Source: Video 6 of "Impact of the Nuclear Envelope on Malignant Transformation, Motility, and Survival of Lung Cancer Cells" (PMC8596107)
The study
The authors compare nuclear pore complexes (NPCs) in non-cancer cells and in human lung cancer cells of low and high metastatic potential. They also apply small compounds, known from their earlier work to loosen the permeability barrier inside the NPC, and examine the cells' behaviour.

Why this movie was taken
It is one of a set of 2D motility recordings of A549_3R, a highly metastatic line derived from human A549 lung carcinoma cells. Here the cells are on a collagen-based matrix in medium with 1% 1,2-trans-cyclohexanediol plus 1% 1,6-hexanediol; they were kept with the compounds for 10 min before recording. Other movies show untreated cells, each compound alone at 2%, and related control compounds. Single panel, label-free transmitted light, no fluorescent marker, 37 °C. Stated duration 10 h; the methods give one image per 10 min, but 122 frames over 10 h would mean about 5 min, so the interval is unsure. No scale bar or clock.

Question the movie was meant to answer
How do the shape and movement of these cells behave over time in the presence of the two compounds together?

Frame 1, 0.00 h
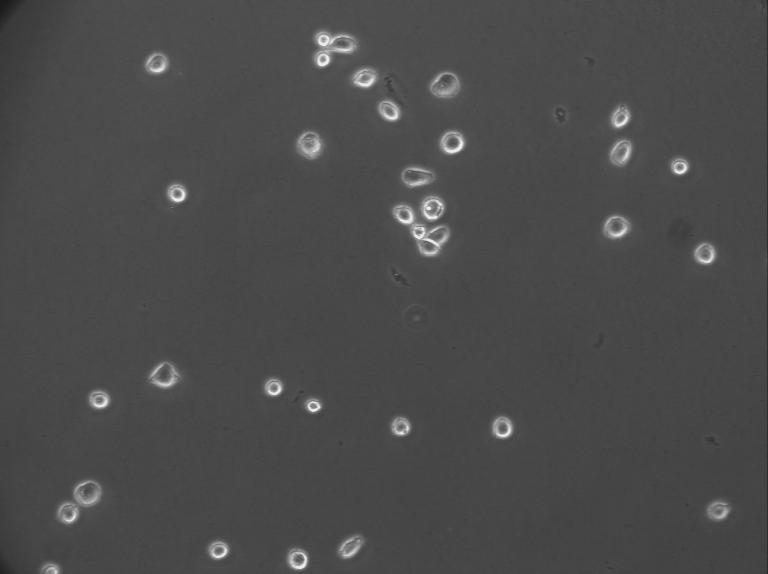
These are A549_3R cells, a highly metastatic lung carcinoma line, scattered sparsely over collagen, so most can move without touching a neighbour. Such a cell normally crawls by polymerising actin into a flat leading edge, gripping collagen through integrins, and pulling its rear forward with myosin II. Its nucleus depends on nuclear pores, where FG-nucleoporins form a selective barrier through weak, largely hydrophobic contacts. Hexanediol and cyclohexanediol weaken such contacts and should make the pores leakier. They can also disturb other protein assemblies, membranes and the cytoskeleton, so any change in motility would not by itself implicate the pores, which cannot be seen here.

After about 10 min in the compounds, most cells are compact and poorly spread: their bright phase rims mark thick, rounded or oval bodies, and few show a broad, thin lamella. Some have an axis or corners, including an angular cell standing apart and a tapered one above the central cluster, so they probably hold some adhesion and cortical tension. The rounding could reflect recent seeding, incomplete attachment or an early response to the compounds; one frame cannot separate these. Nor does it show movement or viability, so what matters next is whether cells spread, polarise and travel, stay round, or break down.

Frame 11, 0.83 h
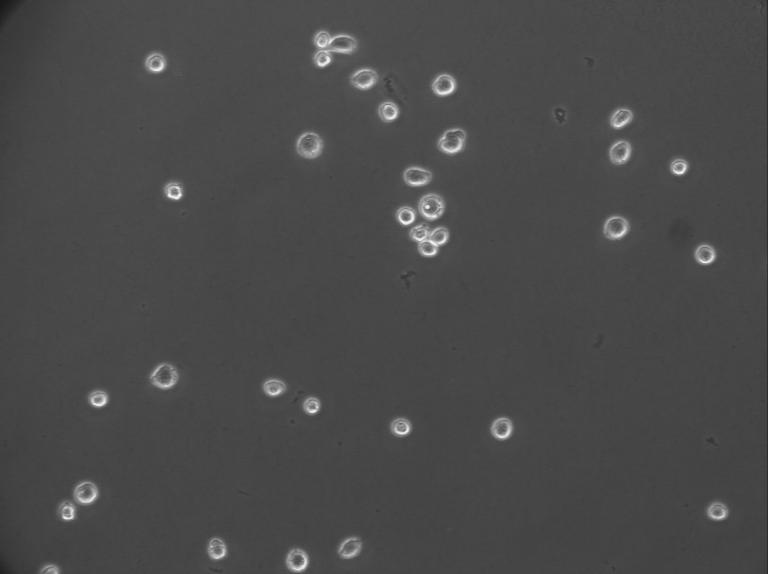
The cells make a brief attempt to spread, then withdraw and stay put. By about 0.25 to 0.33 h the tapered-ended cell of the upper group covers about a fifth more area, and the cell with the bright inclusion pushes out a thin skirt all round. Both extensions are lost again within the hour. The large cell right of the upper group never gains ground: it loses its angular edge and rounds by about 0.4 h, ending with about a quarter less area. The isolated angular cell even widens its base until about 0.5 h and keeps its peak until about 0.66 h before rounding. So protrusion can start but cannot be held, probably because adhesions are releasing while cortical tension pulls the body in. Recent seeding alone looks less likely: in companion recordings, cells in the two diol or triol control compounds also start partly rounded, yet flatten and crawl over the same period.

Cortical activity has not stopped. The cell right of the upper centre grows a rounded lobe, and the small cell in the central cluster becomes larger and knobbly. These are probably blebs, where pressure pushes membrane off a weakened cortex, though swelling or early injury is possible. None makes a lasting lamella or clear net migration, and whether pore leakiness or a direct effect on membrane and cytoskeleton is responsible remains open.

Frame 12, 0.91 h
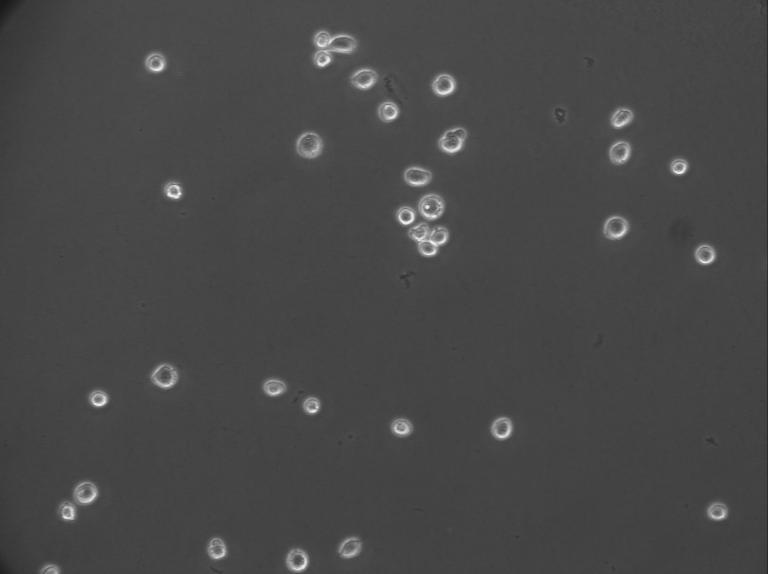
The population is essentially holding still: over this one image step, about ten minutes at the stated interval, the cells keep their rounded or oval bodies and their places on the collagen, and none pushes out a lamella. The tapered cell in the upper group keeps its elongated form against its two small neighbours, so rounding is neither complete nor uniform.

What activity remains is at the surface of a few cells. The lobed cell right of the upper centre still carries its bulge, now more sharply set off from the body, and the knobbly cell in the central cluster shifts its outline slightly without moving away. In other cells, a bleb expands fast and is drawn back more slowly as the actin cortex reassembles beneath it (PMC7817837), a cycle usually much shorter than this image step. The lobe could therefore be a slow, poorly retracted bleb or a series of new ones at the same weak spot; sampling this sparse cannot tell. Neither produces traction or travel so far.

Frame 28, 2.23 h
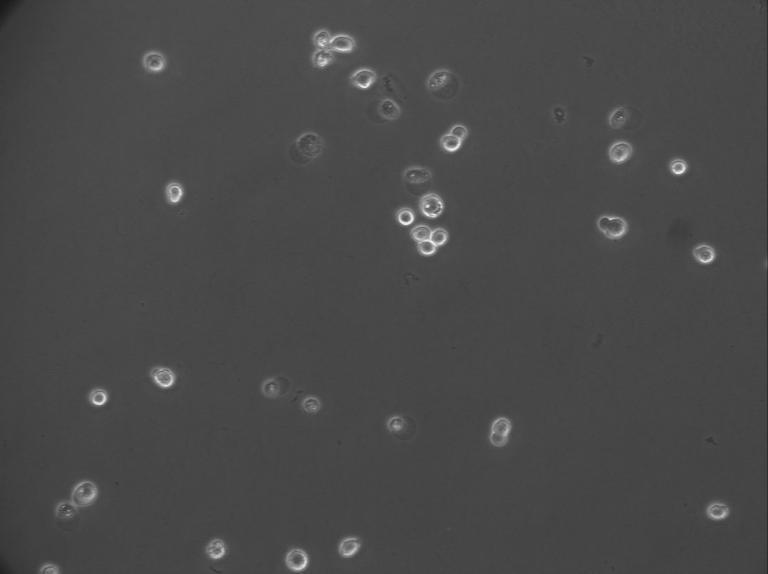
Cells are now dying, probably by lysis: nine of 34 lose their phase brightness while neighbours stay bright, so focus is not the cause. The lower-middle cell swells by about 1.57 h and is a ghost by 1.65 h. The large cell right of the upper group follows, swelling and then fading to a ghost by 1.90 h. The large cell left of centre grows tapered, stays bright past 1.98 h, and is a ghost by 2.23 h. Fading implies that cytoplasm is leaking out or being diluted through a failing plasma membrane. The granular remnant, probably nucleus and condensed organelles, often sits beside a faint balloon of detached membrane. This resembles necrosis, including necrosis following apoptosis, though no death marker confirms it.

Bulges now have different fates. Three cells are two-lobed and keep their lobes, like unretracted blisters, although division is not excluded. The knobbly cluster cell becomes smooth again by about 1.7 h, and the lower-right cell puts out and withdraws blebs from image to image, so some cells can still rebuild their cortex.

No cell migrates. In companion recordings, untreated cells spread and crawl, cells in 2% cyclohexanediol round up but stay bright for 10 h, and cells in 2% hexanediol lyse in this same staggered way. Hexanediol is therefore the likelier cause of lysis, but a pore-specific route cannot be inferred.

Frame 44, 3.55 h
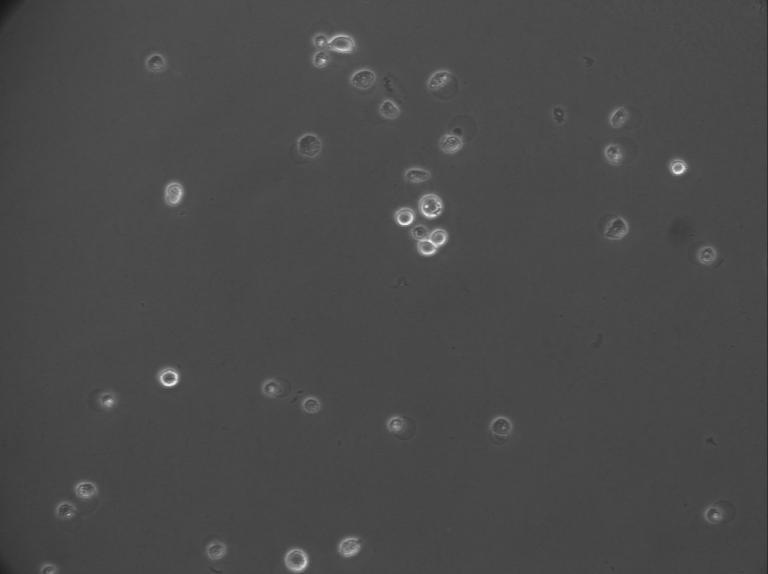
Lysis is now the dominant fate: fifteen more cells fail, leaving ten of 34 phase-bright. Deaths are scattered in time, but each is abrupt. Both small neighbours of the tapered cell in the upper group fail together by 2.31 h while the tapered cell they touch stays bright. One cell in the central cluster fades by 2.48 h, again without its touching neighbours, so each cell probably reaches its own limit of membrane or volume control. The upper two-lobed cell and the one at right are intact at 2.89 h and granular ghosts by 3.14 h.

Most cells enlarge a little before failing. The lower-right cell shows the slowest route: it blebs until about 2.6 h, then swells and pales until 3.14 h, leaving a small remnant by 3.31 h. This suggests water entry before rupture, though no dye tests permeability.

All three two-lobed cells lose both lobes together, leaving thin membrane, with a small dark residue inside the upper one. That favours blisters sharing one cytoplasm and weakens division. The isolated, formerly angular cell at left behaves differently: it blebs irregularly on one side from about 2.2 to 3.1 h, then becomes smooth, compact and bright. Its cortex is probably still contractile and able to pull blebs back. None spreads or crawls, so any motility readout here is dominated by cell death.

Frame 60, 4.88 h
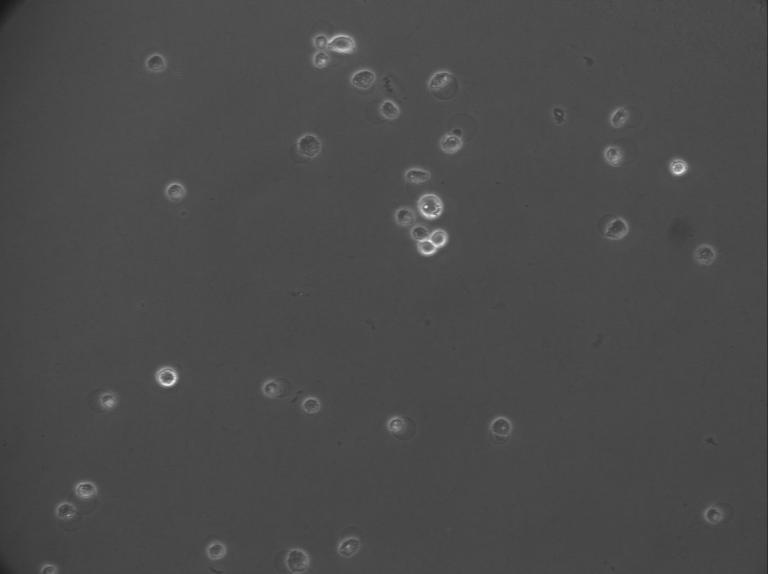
The remaining cells go on lysing one at a time: four of ten phase-bright cells fail. The left-side oval cell is a ghost by 3.64 h. The left cell of the central cluster broadens and dims by 3.97 h, is granular one image later and goes on fading, as if residual contents keep leaking from the dead body, while its bright neighbours persist. The two lowest cells follow: one puts out knobbly blebs from about 3.9 h before fading by 4.38 h, and the other grows a bulge slowly from about 4.2 h and is a ghost by 4.79 h. Swelling or bulging before the loss of contrast again fits water entry and a cortex that can no longer hold the membrane.

Fewer deaths than before partly reflects fewer cells left to die; whether the survivors are more resistant is unclear. The tapered cell keeps its shape and the cluster's touching pair stays bright, but none spreads or crawls, and brightness alone does not prove viability. Most earlier ghosts stay in place with little further breakdown, probably as nuclear and cytoskeletal residues still attached to the collagen.

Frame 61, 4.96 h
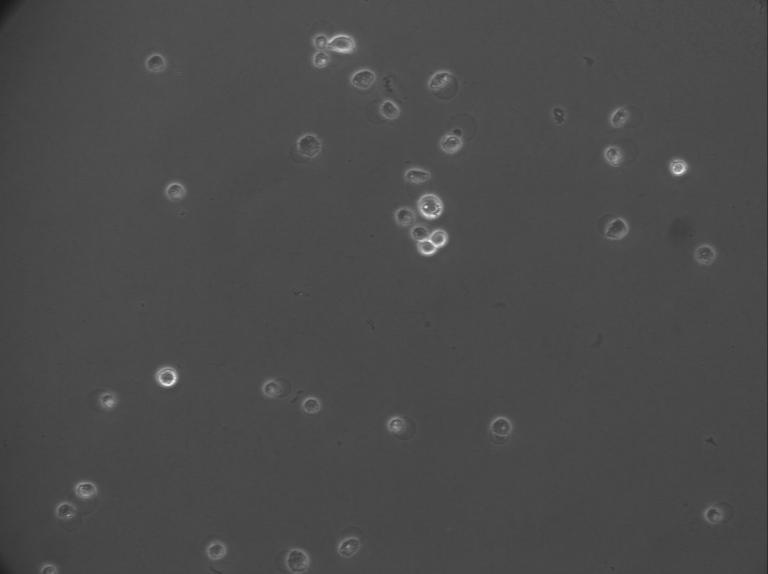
The surviving cells hold steady over this image step of about ten minutes. The same six stay phase-bright: the tapered cell, the large round cell and touching pair of the central cluster, and the isolated cells at left and right. None loses contrast, spreads or moves. Their retained contrast suggests that their membranes still hold dense cytoplasm, although it does not show that they are metabolically healthy. With so few cells left and deaths spaced irregularly, one interval without a death does not mean the lysis has stopped.

The bright pair still touches a pale, granular neighbour without fading, which again fits each cell failing on its own rather than damage passing quickly through contact. Among the dead cells, the small granular one left of the bright isolated cell at right keeps the faint membrane balloon it has carried since it ruptured at about 2.8 h. The balloon persists rather than growing, so it is residual membrane, not renewed activity. The other remnants keep their places and shapes.

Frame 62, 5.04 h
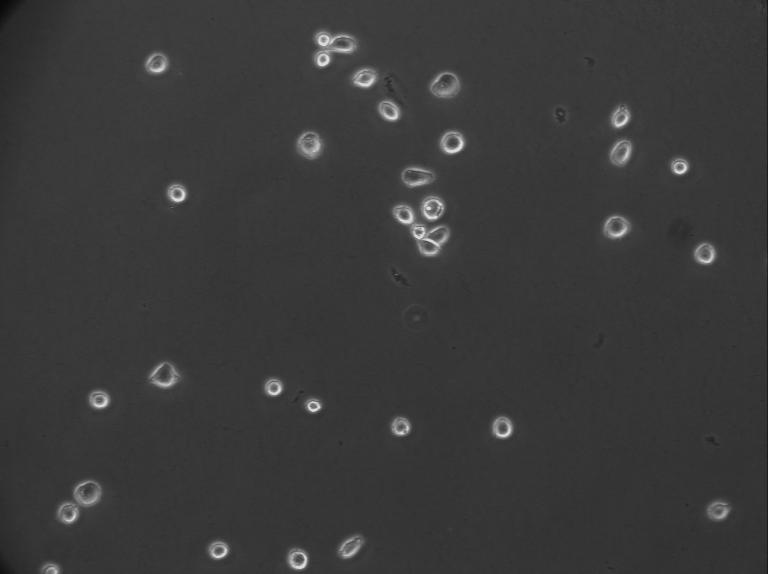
The cells have not recovered: the recording has restarted from its beginning, and this image is the opening one shown slightly darker. Within one frame every pale remnant regains dense, phase-bright cytoplasm, the detached membrane balloons vanish, and the angular isolated cell, the tapered cell above the central cluster and the touching neighbours return to their opening shapes. Lysed cells cannot reseal, rebuild their contents and resume their old outlines together in minutes, and washing out the compounds would not produce this either.

The biological endpoint is therefore the previous frame: six of 34 cells phase-bright, the rest lysed in place, and no sustained crawling.

One pass is 61 images, the same number as in companion 10 h recordings, so each image is about ten minutes and real elapsed times are about twice the labels. The first lysis then falls at about 3.3 h into recording, and 24 of the 28 deaths by about 7 h, a slow, staggered loss of membrane integrity rather than immediate solvent rupture, probably reflecting cumulative toxicity.

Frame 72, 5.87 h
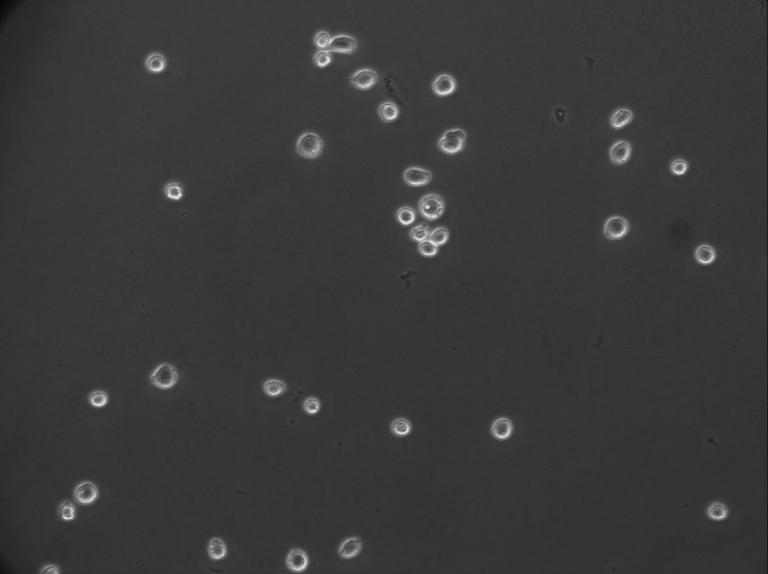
The cells are rounding up exactly as in the first pass: each image repeats the one 61 frames before it. This is the same experiment seen again, covering roughly the first 1.7 h at 10 min per image, and not a second response or recovery.

The early failure runs in two steps. The tapered-ended cell in the upper group first lengthens, by 5.29 h, then shortens into an oval by 5.62 h, and the cell with the bright inclusion gains and loses a thin skirt over about the same time. These cells could still extend briefly but could not hold the extension. In the central cluster, the touching pair changes from wedge-shaped cells with a broad contact to two rounder cells meeting over a shorter one. Cortical tension is probably winning over both matrix and cell–cell adhesion.

The isolated angular cell holds its peak until 5.70 h before rounding, while other cells develop lobes or knobbly surfaces. All still look phase-bright, so adhesion and shape control fail well before the visible lysis.

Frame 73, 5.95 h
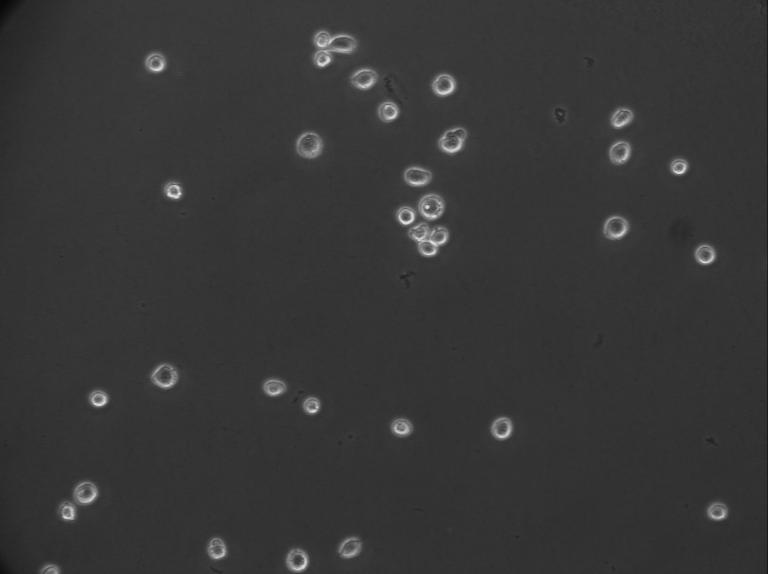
The cells are in a quiet stage between early rounding and lysis. Over this one image step, about ten real minutes, all of them stay phase-bright and in place, and none extends a lamella. Their dense contents are still held in, so membranes have not visibly failed even though spreading and crawling have already stopped.

The visible activity is local and cortical. The knobbly cell of the central cluster becomes more irregular, with a more distinct bulge on its free side, while the two neighbours it touches barely change. The lobed cell right of the upper centre keeps its bulge, which is now more clearly pinched off from the body. Cortical actin is probably detached or weak at these spots, letting internal pressure hold the membrane out, but neither bulge moves its cell.

Because this repeats the first pass, it is not independent evidence that the response is reproducible.

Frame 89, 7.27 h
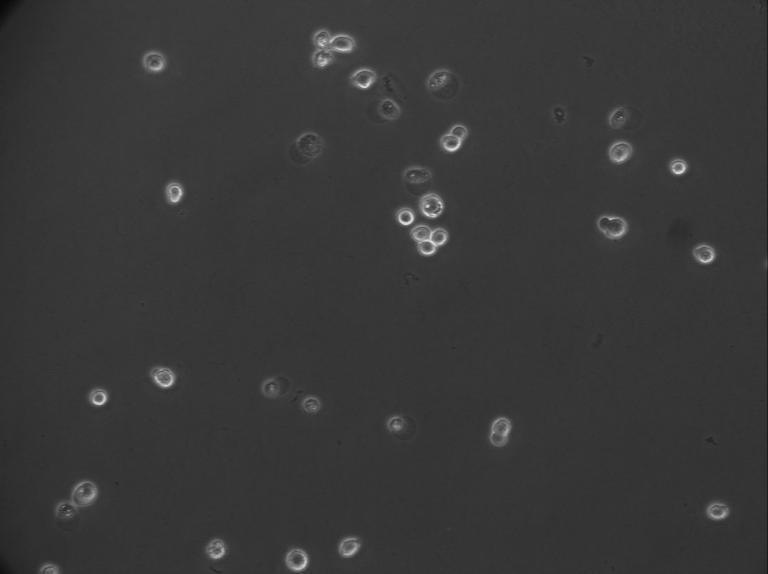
The cells pass from cortical failure to lysis here, at about 1.8 to 4.5 h of real time if images are 10 min apart. These are the same nine deaths as in the first pass, now easier to order. The lower-middle cell swells by 6.61 h and is a ghost one image later; three more follow by 7.02 h, and five fail between 7.11 and 7.27 h. That clustering suggests that similar damage is accumulating across the population, with each cell reaching its limit separately.

Swelling is not always visible first. The large cell left of centre becomes tapered but hardly changes in area, stays bright past 7.02 h, then is empty and granular by 7.27 h. The oval cell above the central cluster bulges downward by 6.36 h and later leaves its membrane balloon on that side, so rupture may follow a weak cortical site.

A lasting bulge does not doom a cell at once: the knobbly cell in the cluster becomes smooth and round by 6.86 h and is still bright. Two other cells become two-lobed without moving away.

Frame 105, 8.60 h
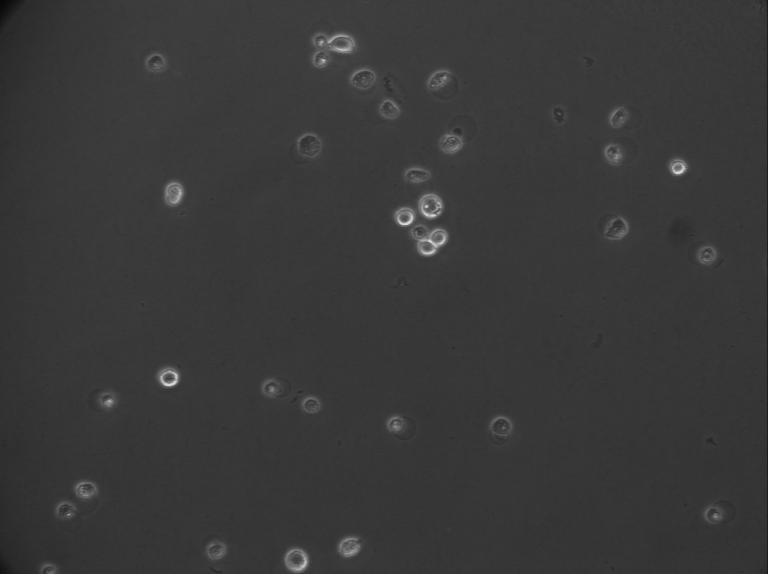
The cells pass through the main wave of lysis again, now at about 4.5 to 7 h of real time if images are 10 min apart. Fifteen cells fail, often in clusters. The two small cells touching the tapered cell of the upper group and the lower two-lobed cell go first, by 7.36 h. The large lower-left cell, the upper-left isolated cell and the left member of the central trio follow by 7.52 h. Three more fail by 7.85 h, and both remaining two-lobed cells and the far-right cell by 8.18 h. Three slower cells, including the lower-right one that swells first, are ghosts by 8.43 h. Ten cells are still phase-bright, among them the tapered cell between its two dead neighbours.

After rupture, the membrane balloons below the oval remnant and beside the large cell left of centre fade away, while those beside the lower-middle remnant and its neighbour persist with the granular bodies. Detached membrane therefore collapses in some cells and holds its shape in others. The upper two-lobed cell leaves a small dark residue inside its ballooned lobe.

The formerly angular cell at left blebs on one side until about 8.2 h, then becomes smooth, compact and brighter. That fits a cortex still able to contract around dense cytoplasm, but no cell spreads or crawls.

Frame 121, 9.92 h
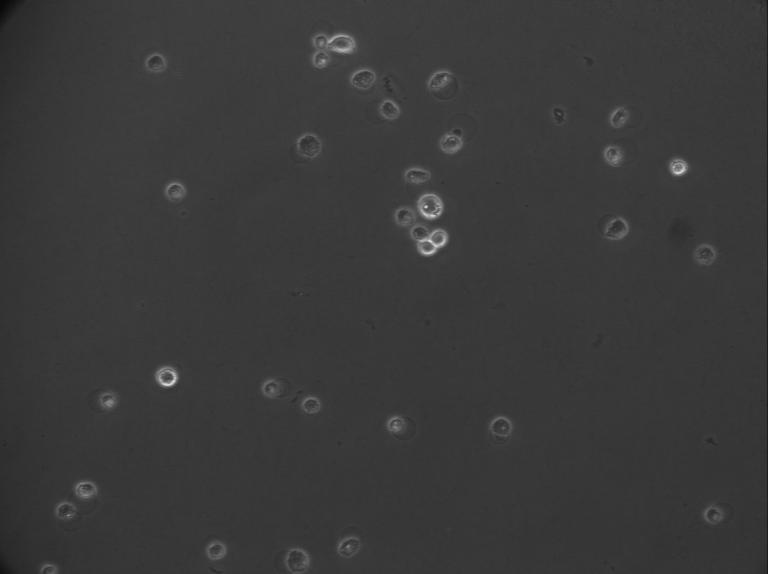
The last cells are still lysing singly, now at about 7 to 9.8 h of real time if images are 10 min apart. These are the same four deaths as in the first pass, leaving six phase-bright cells. The left-side oval cell is a ghost by 8.68 h. The left cell of the central cluster broadens by 9.01 h and is granular by 9.09 h. One of the two lowest cells turns knobbly by 9.01 h and is pale by 9.42 h, while the other bulges from about 9.26 h and is empty by 9.83 h.

In the last three, shape changes precede loss of contrast, as expected if the cortex yields before the membrane fails. The lead varies: the cluster cell swells for about one image, whereas the lowest cell bulges for about an hour of real time. The touching pair stays bright beside its dead neighbours.

Several membrane balloons in the lower field persist throughout, so detached membrane can keep its shape for hours after the cell is dead. No survivor spreads or crawls: under this treatment the recording mainly reports lost adhesion and viability, and cannot show how pore leakiness affects migration.

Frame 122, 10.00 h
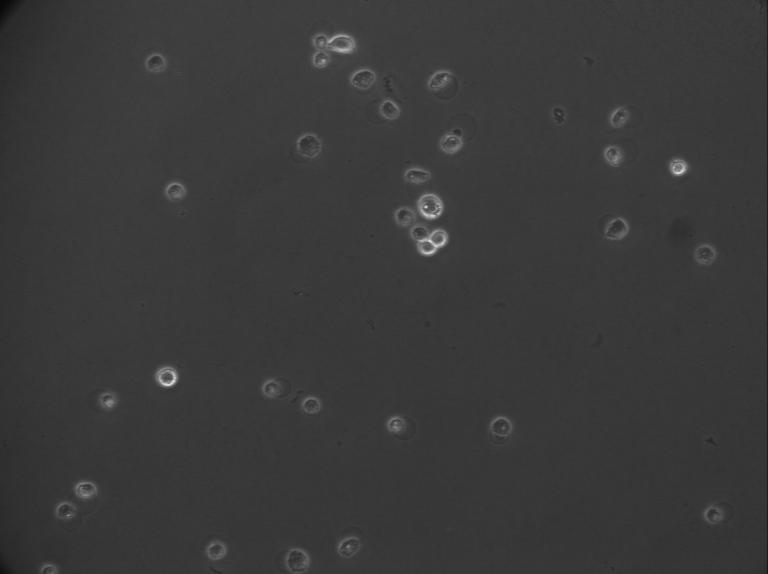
The surviving cells hold steady in this last image step, and the second pass ends where the first did. The same six keep their phase brightness and places: the tapered cell, the large round cell and touching pair of the central cluster, and the isolated cells at left and right. About a fifth of the population therefore still holds dense cytoplasm, but none has spread or crawled. Whether these cells are resistant or simply slower to fail cannot be told, because the last death came only about half an hour of real time earlier.

The dead cells remain fixed in place. The granular remnant left of the bright isolated cell at right still carries the faint balloon it formed at rupture, so that membrane has kept its shape for about four hours of real time.

Overall, the cells lose adhesion and shape control, then membrane integrity. In the companion recordings, untreated cells spread and crawl, 2% cyclohexanediol rounds cells without lysis, and 2% hexanediol rounds and lyses them over a similar time. The compounds are therefore the likely cause, with hexanediol probably driving lysis. A viability dye and a pore-leakage reporter would be needed to separate toxicity from pore effects.

